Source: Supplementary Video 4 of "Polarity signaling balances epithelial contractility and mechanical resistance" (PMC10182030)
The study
The authors grow primary keratinocytes from newborn mice, with or without the polarity kinase aPKCλ, let them form multilayered sheets in high-calcium medium, and examine their actomyosin, keratins, junctions and mechanical behaviour.

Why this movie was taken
It belongs to the sheet detachment assay, used to compare the mechanical state of whole sheets. Cells were seeded in 96-well plates, differentiated for 48 h in 1.8 mM calcium, then given dispase (1.25 mg/ml), an enzyme used to free sheets from their substrate. They were imaged live on an Evos microscope at 32 °C. The view is greyscale transmitted light, with no fluorescent marker. Left panel: control (Ctr); right panel: knockout, labelled aPKCiota-/- (the paper calls this aPKCλ). No inhibitor is labelled. The clock runs from 00:00 to 00:54, marked min, apparently one minute per frame, although the methods state an image every 30 s, so the exact interval is unsure. No scale bar is visible.

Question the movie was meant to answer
How do the sheets behave after dispase is added, and does this differ in any way between the two genotypes?

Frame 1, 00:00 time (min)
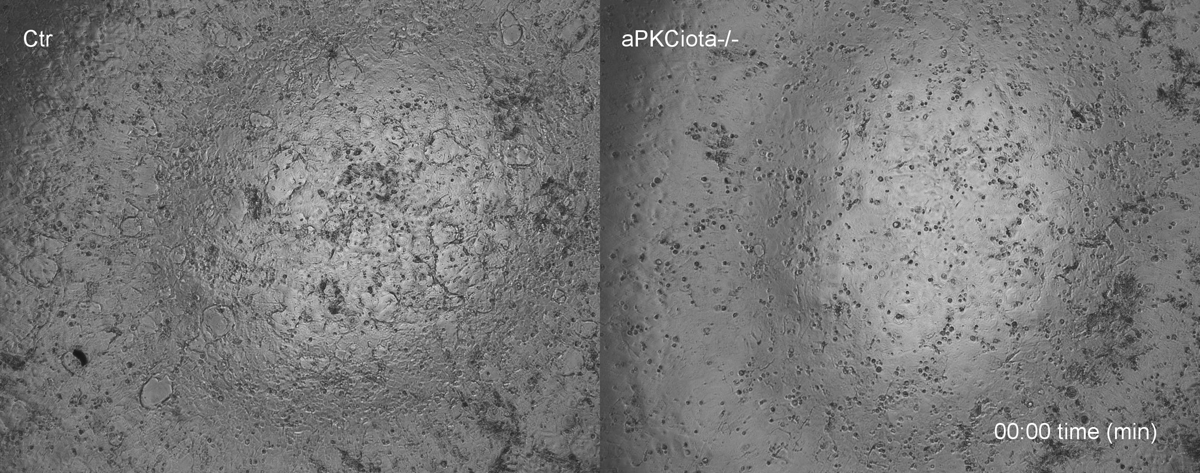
These are sheets of newborn mouse keratinocytes after 48 h in high calcium, the signal that lets cadherins engage, so the cells build adherens junctions and desmosomes and begin to stratify. Actomyosin pulls on the adherens junctions and keratin filaments tie the desmosomes together, so tension generated in one cell is shared across the sheet. Integrins on the basal cells resist that pull by gripping the matrix beneath. Dispase is known to cut matrix proteins such as fibronectin and collagen IV while largely sparing cell-cell junctions. It should therefore remove the anchor and let the sheet reveal its stored tension and cohesion; comparing genotypes asks whether aPKCλ sets that mechanical state.

At clock zero both sheets still seem anchored: cells cover the field in each well, with no retracting edge or clear bare substrate. The control layer is textured, with many curved, ridge-like outlines that are probably borders of stratified patches or small folds. The knockout layer looks smoother, and the close-up shows many rounded cells, single or clustered, over a flat layer; these are probably shed or dying cells, which the control also carries. Without a marker, neither tension nor junction quality can be read yet, and these starting differences could reflect well-to-well variation as well as genotype.

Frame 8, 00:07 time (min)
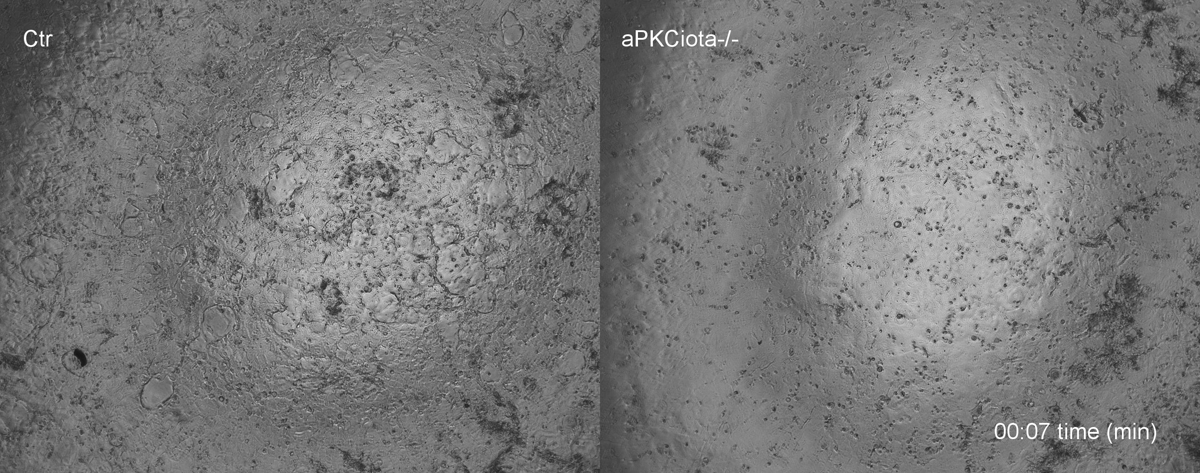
Both sheets still hold to the substrate, with no free edge or recoil, so the anchorage that survives dispase is still enough to balance whatever tension the cells carry. Digestion of the basal matrix is probably under way, but a sheet can lose many of its attachments before it moves.

The visible change is shared by the two wells. Rounded cells fade or disappear gradually from both layers, about a quarter of them in the knockout and a sixth in the control. This suggests that weakly held cells are drifting away, although detail softens by a similar amount in both wells, so settling focus probably accounts for part of it.

In the knockout, irregular outlines along one flank of the central region, already faint at the start, become more distinct within the first few minutes and then persist. They may be patches buckling slightly, but the cells around them do not shift together. The control keeps its ridges and cell clusters in place. Neither genotype therefore shows clear loosening yet, and nothing here separates them in tension or cohesion.

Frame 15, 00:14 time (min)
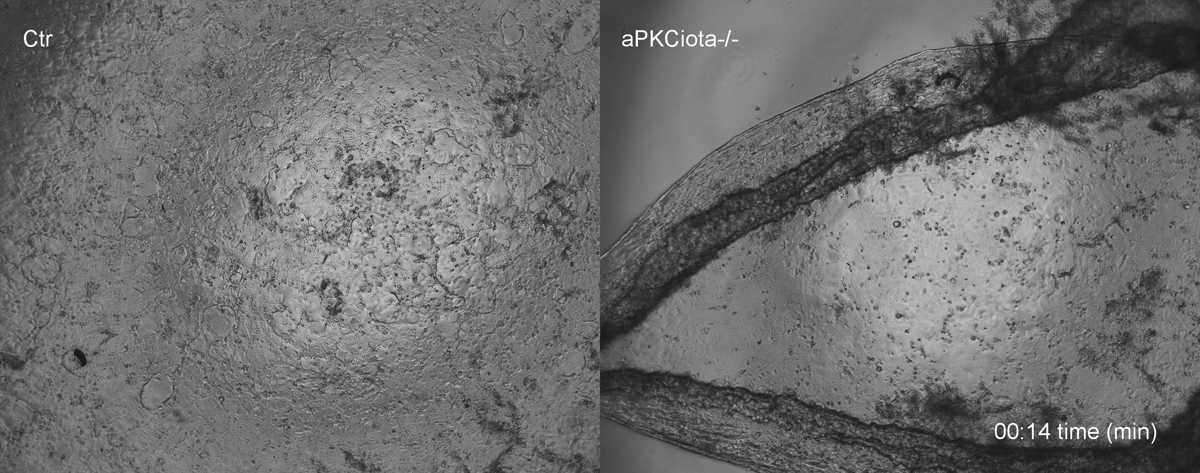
The knockout sheet has lost its hold at the periphery and is peeling inward, while its centre stays anchored: individual rounded cells there keep their positions. No free margin is visible at minute 10. The first edge of a thick rim enters at minute 11, another appears opposite by minute 12, and two minutes later both have swept well inward, leaving bare substrate behind; about half of the anchored area is lost between minutes 11 and 14. Such an abrupt start fits gradual matrix digestion until the remaining anchors can no longer resist the sheet's tension.

The rim appears folded or rolled over the attached centre, and lines run along it, probably wrinkles or aligned cells. Curling suggests unequal tension between upper and basal layers, perhaps from apical actomyosin. The rim moves as one piece, so cell-cell junctions still transmit force. It came in from outside the field, so the outlines near the centre were not the visible release site.

The control does not visibly move. Earlier knockout release could reflect stronger contractility, weaker matrix adhesion or faster dispase access; timing alone cannot separate these.

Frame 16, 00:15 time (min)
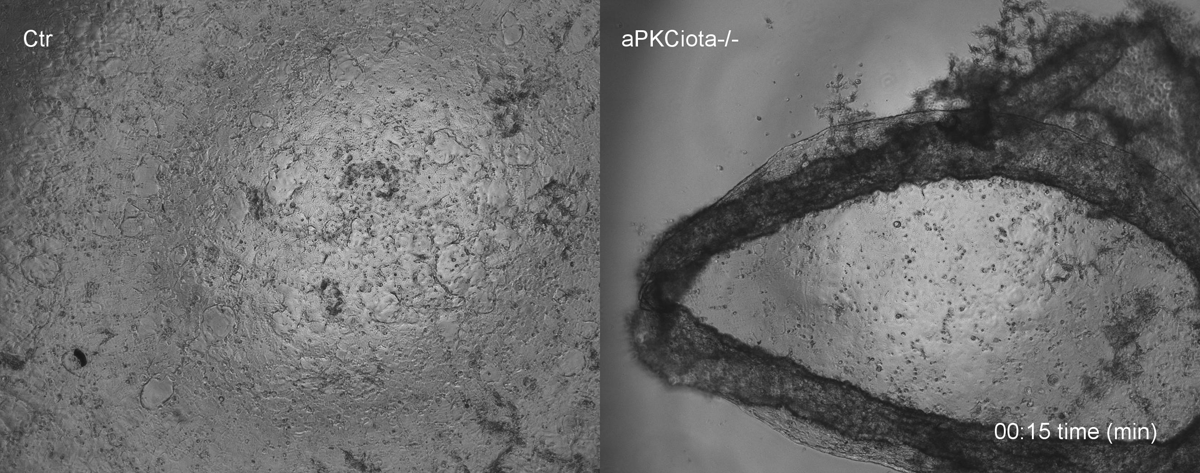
The knockout sheet keeps releasing, and the detached part is drawing together around a shrinking anchored island, which loses about a quarter of its area in this one clock step. The two rims have joined at one end, so the margin now wraps around that end. The largest advance is at the opposite end, where a broad fold sweeps over layer that was still exposed. That is too fast for cell migration and fits stored tension recoiling as the last matrix anchors fail.

The rim's wide, lined flap has become a narrower, darker band, so it is probably folding and compacting. It stays continuous, with tightly packed cells visible in the lifted part, so its junctions carry the load. The ragged clumps outside it are probably loosely held surface cells.

Rounded cells mid-island keep their positions, but clusters nearest the advancing fold seem displaced inward, suggesting that this flank is starting to yield. The control remains anchored.

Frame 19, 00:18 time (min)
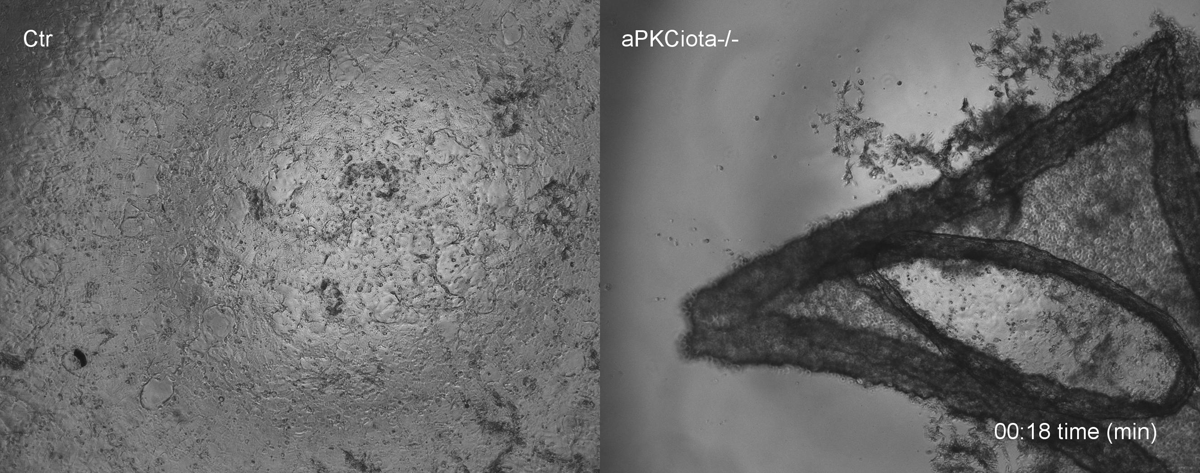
The knockout sheet is still shrinking around its last anchored area, and each clock step now removes roughly two fifths to a half of what remains. The peel front has closed into a loop around an island only about a sixth of its size three minutes ago, while rounded cells in mid-island hold their positions until the front is close. The front therefore sweeps over cells still gripping the substrate, instead of the whole island sliding.

The outer margin, bowed before, has been pulled nearly straight between two corners, as expected of a cohesive sheet under tension. Between this thick edge and the crease at the peel front, a thinner lifted part shows a continuous cobblestone of cells, so cell-cell junctions survive both dispase and strong folding. Contracting actomyosin and passive elastic recoil could both drive this. The ragged clumps stay behind as the margin retreats, supporting the idea that they were poorly joined to it.

The control remains anchored with every ridge in place, so the difference in release timing widens, though its cause remains open.

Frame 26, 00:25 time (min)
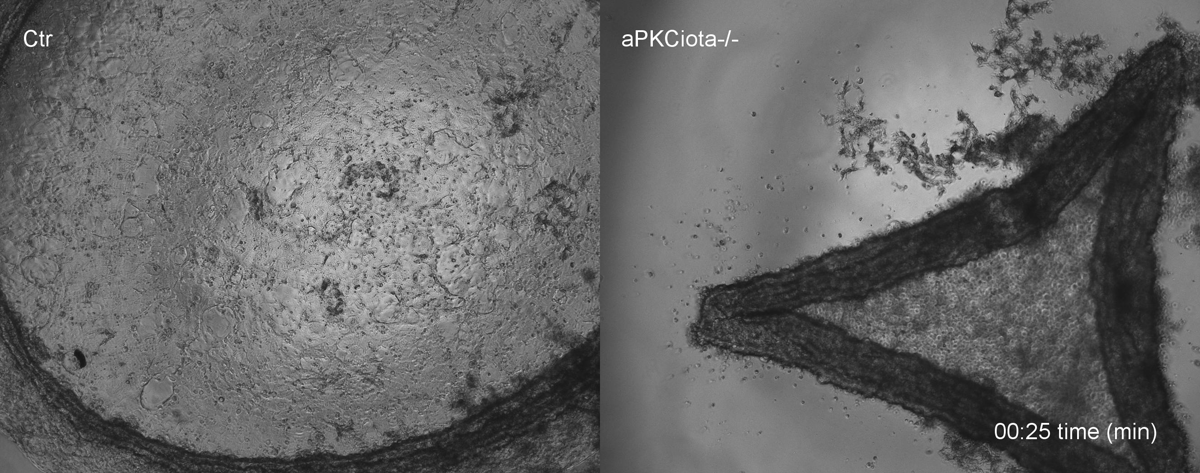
The knockout sheet loses its last visible anchorage, and the control begins to release. In the knockout, the gripping island shrinks to a small patch by minute 19 and is gone by minute 20. The crease around it then smooths out, as expected if it existed only while lifted cells pulled against attached ones. The island's flat, spread cells become a crowded cobblestone, probably because basal cells shorten sideways and thicken once the matrix stops holding them stretched; in other dispase-lifted keratinocyte sheets, cells do become taller than wide (PMC3599259). The fast recoil ends with the anchorage, but the triangle goes on tightening: between minutes 22 and 25 its folds close over about a fifth of the layer exposed between them. Its thick, rolled edges stay continuous, showing that the junctions survive; residual attachment at the corners could help keep this shape.

The control's peel front enters at about minute 22 and advances as a smooth, continuous arc, with lifted cobblestone layer behind it. Cells ahead of it keep their places. The control therefore also stores tension and stays cohesive, but releases roughly ten clock minutes later and, so far, more gradually. Weaker adhesion or higher contractility in the knockout would both explain that.

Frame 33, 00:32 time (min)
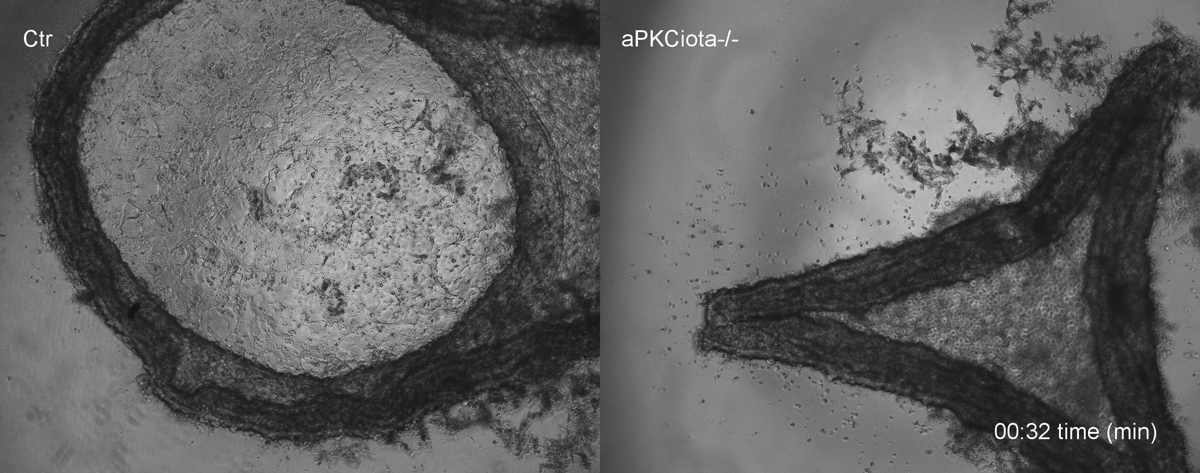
The control sheet now goes through the knockout's sequence, releasing from its periphery around an island of gripping cells. The peel front advances at every clock step, a free outer margin follows it in by about minute 27, and fronts from the opposite flank bring it close to a full loop by minute 32. A dark particle on the layer stays put until the front passes, then is carried inward, as expected if the sheet recoils only once its matrix anchors fail. Central cell clusters hold their places, while clumps by the far flank are displaced inward, so they are probably loosely bound or on a yielding layer. The lifted strip narrows into a thick, locally buckled fold without tearing.

Recoil and cohesion are therefore shared by both genotypes. About ten minutes after its front appeared, however, the control keeps a large island, whereas the knockout had detached in about eight. Slower release fits stronger residual adhesion or weaker tension in the control, or slower dispase access.

The fully detached knockout is still shortening slowly. Its rolled edges close together near the pointed corner, and the layer exposed between them loses about another third of its area.

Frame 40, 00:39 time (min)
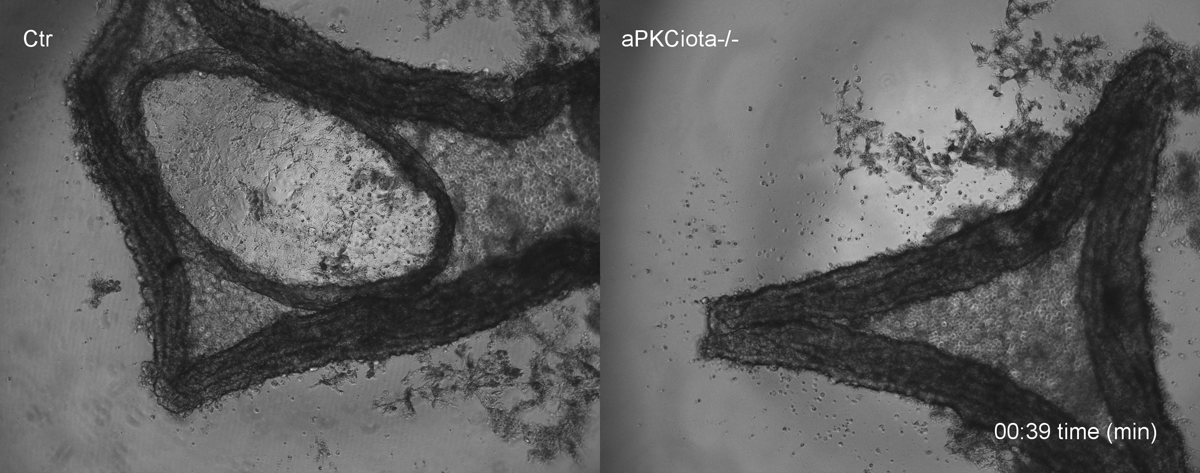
The control sheet keeps peeling off its last anchored island, which shrinks to about a third of its size at minute 32, and it now takes on the knockout's angular shape. The bowed outer margin pulls almost straight on either side of a sharp corner that has formed by minute 34. That corner then stays nearly fixed, as expected if a few remaining attachments pin it against the pull of the sheet, which supports the same suggestion for the knockout. Cobblestone layer is exposed between the thick margin and the crease around the island.

Release is steady, with about a seventh of the remaining island lost at each clock step. A smooth retreat suggests that anchors fail in turn as the front reaches them, rather than in large groups. Surface clusters hold until the front comes close, then compact or shift. The margin stays continuous and leaves loose clumps behind.

Seventeen clock minutes after its front appeared, the control still grips, so the contrast in release speed grows. The knockout shortens more slowly than before, its exposed layer narrowing by about a sixth, which suggests that its recoil is running down or is held back by its corners.

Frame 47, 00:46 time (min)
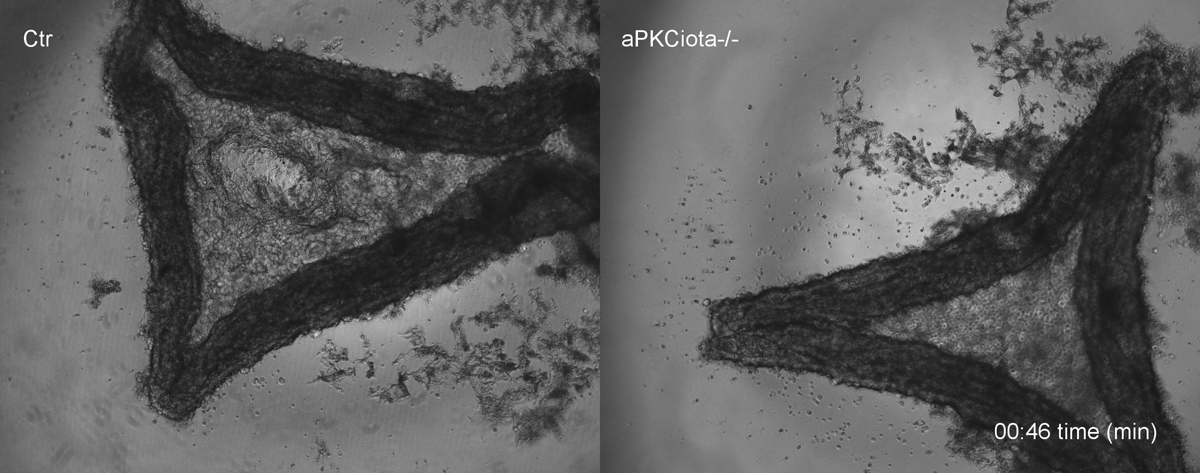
The control sheet loses almost all of its remaining anchorage and reaches the state the knockout reached by about minute 19. The island goes on shrinking at every clock step, and the loss quickens at minutes 41 and 42, when the peel front advances about twice as far as before on the flank with the loose clusters. A new crease forms there inside the old one, and the old fold flattens into cobblestone. This fits a group of anchors failing together on that flank. The island is small by minute 44 and its sharp boundary is fading at 45. By 46 only soft wrinkles surround a brighter patch, either relaxing tissue or a last weak attachment.

As the anchors yield, the thick margins pull inward and converge, while the near corner stays pinned. No tear opens, so the control's junctions also survive the recoil.

Release has taken about 24 clock minutes since the front appeared, against about eight in the knockout, which now only tightens very slowly. The two sheets look alike in shape, so the contrast lies mainly in timing. Stronger control adhesion or higher knockout tension remain possible, but one field per genotype cannot exclude well-to-well variation.

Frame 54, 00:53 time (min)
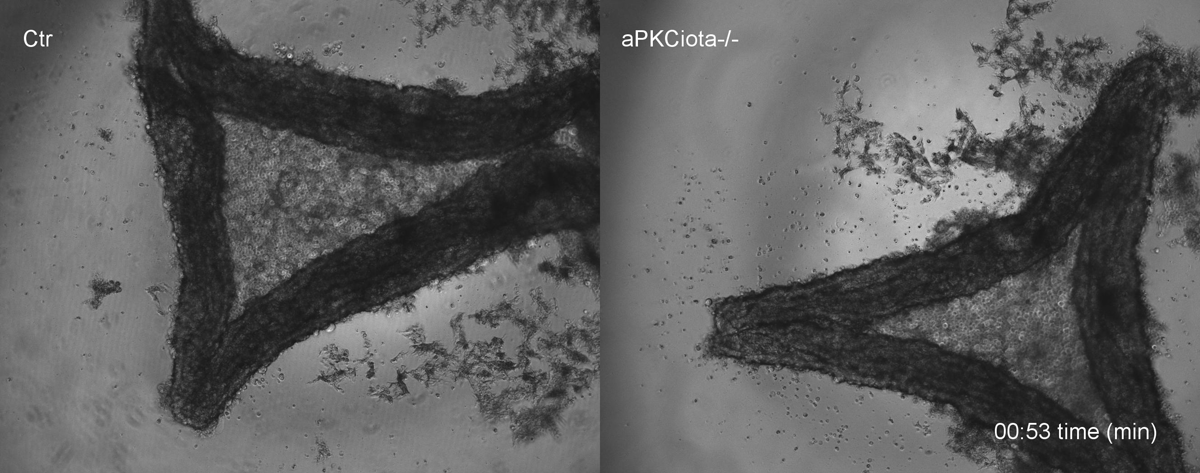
The control sheet lets go of its last patch and is now, like the knockout, without any visible anchored island. The bright patch that I left open as relaxing tissue or a weak attachment shrinks from its edges at minutes 47 and 48, with wrinkles still gathered around it, and is gone by minute 50. That favours a last group of gripping cells, and extends the control's release to about 28 clock minutes from the front's appearance, against about eight in the knockout. The wrinkles then relax into an even cobblestone of crowded cells, as expected once no cells hold out against the pull; its softer look may partly be the sheet lifting out of focus.

The freed control sheet keeps contracting slowly. Its free side moves inward, folds close together at one corner, and the corner I called pinned now creeps inward while nearby debris stays put, so any attachment there is yielding. The margins remain continuous. The knockout is almost still, closing by barely a tenth over the same minutes, so its recoil is probably nearly spent or still held at its corners.

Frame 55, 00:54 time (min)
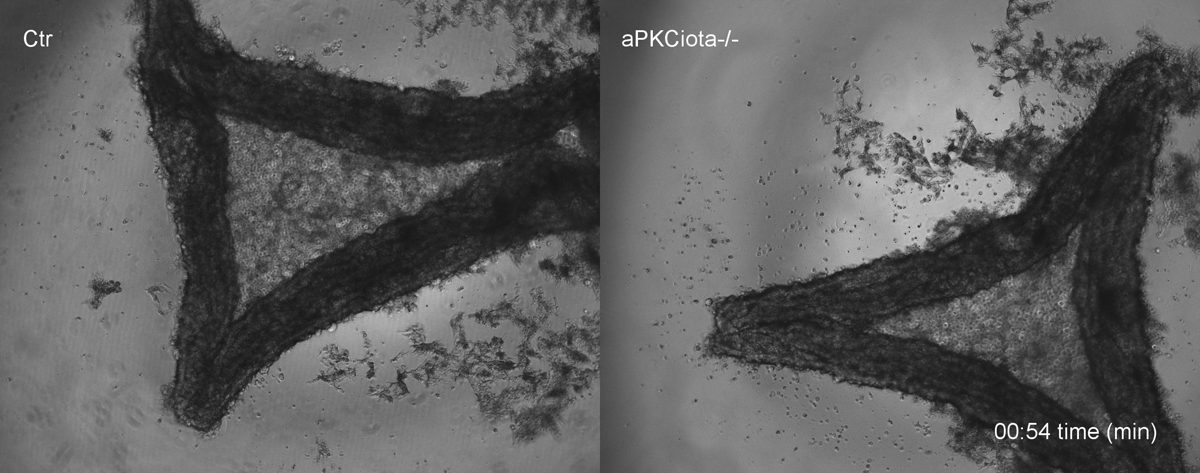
The control sheet is still shortening slowly with no anchored island left. In this last clock step its free side and neighbouring corner creep inward past debris that stays put, which again suggests that any attachment at that corner is giving way. Cobblestone cells shift the same way, slightly more beside the moving fold than deeper in, so the layer is both carried along and mildly compacted. That probably reflects slow viscous relaxation or continued actomyosin contraction, which a movie without an inhibitor cannot separate. The knockout does not visibly change.

Over the whole movie, both sheets recoil without visible tearing and end as similar folded triangles, so loss of aPKCλ does not abolish tension or cohesion here. The knockout starts earlier and releases about three times faster, a ratio that holds even if frames are 30 s apart. Higher tension, weaker matrix adhesion or well-to-well variation could each explain this; replicates and direct measurements are needed.

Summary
Keratinocyte sheets store tension: actomyosin pulls through junctions while integrins on basal cells hold the matrix. Dispase is known to cut that matrix (PMC2751804), so the sheet recoils once its remaining anchors can no longer resist. At minute 0 both sheets cover their fields without a free edge, and over the next minutes rounded cells fade from both.

The knockout's peel front enters at minutes 11 to 12. By minute 15 its margin wraps around an anchored island where rounded cells keep their places, and by minute 20 the island is gone. By minute 25 the sheet is a folded triangle of crowded cobblestone cells. It keeps tightening ever more slowly, so that the layer exposed between its folds is roughly halved by the end.

The control follows the same sequence later. Its front enters at about minute 22, its island shrinks at every step and fastest near the end, and its last gripping patch disappears by minute 50. It is still shortening slowly at minute 54. Neither sheet visibly tears, so cell-cell junctions carry the load in both. The movie cannot separate active contraction from elastic recoil. In other dispase-lifted keratinocyte sheets, blebbistatin strongly reduces the shrinkage, and both passive and active parts are proposed (PMC3599259).

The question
The movie answers partly. It shows clearly how the sheets behave: both stay anchored, peel inward from the periphery, fold and contract as cohesive pieces. The genotypes differ in timing. The knockout releases about ten clock minutes earlier (minute 15, against an anchored control) and takes about 8 rather than 28 clock minutes to lose its last island (minutes 12 to 20 against 22 to 50). Compared at matched island sizes, the knockout peels three times faster: the same shrinkage takes it minutes 12 to 18 and the control minutes 25 to 43. Minutes 25 and 46 show this best, and minute 54 shows similar end shapes. The cause stays open: the knockout could have higher tension or weaker matrix adhesion. With one field per genotype, well-to-well variation or dispase access could also contribute.

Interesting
First, onset and peeling differ by unequal factors: the control starts about twice as late but peels about three times more slowly. A simple delay would not explain this, so adhesion or tension may affect how the front spreads. Confidence is moderate, because dispase timing is uncertain. Replicate wells with dispase dose series, blebbistatin and integrin staining would test it.

Second, both free margins roll into thick folds, which suggests a contractility difference between upper and basal layers. The curling is clear, but its cause is a guess. Side-view imaging of phospho-myosin, with local laser cuts in each layer, could locate the tension.

Third, before release the control has ridge-like outlines, while the knockout looks smoother with more scattered rounded cells. Loss of aPKCλ might alter stratification or cell shedding. Confidence is low, since seeding density could differ. Counting cells, staining differentiation and death markers, and re-expressing aPKCλ would test this.

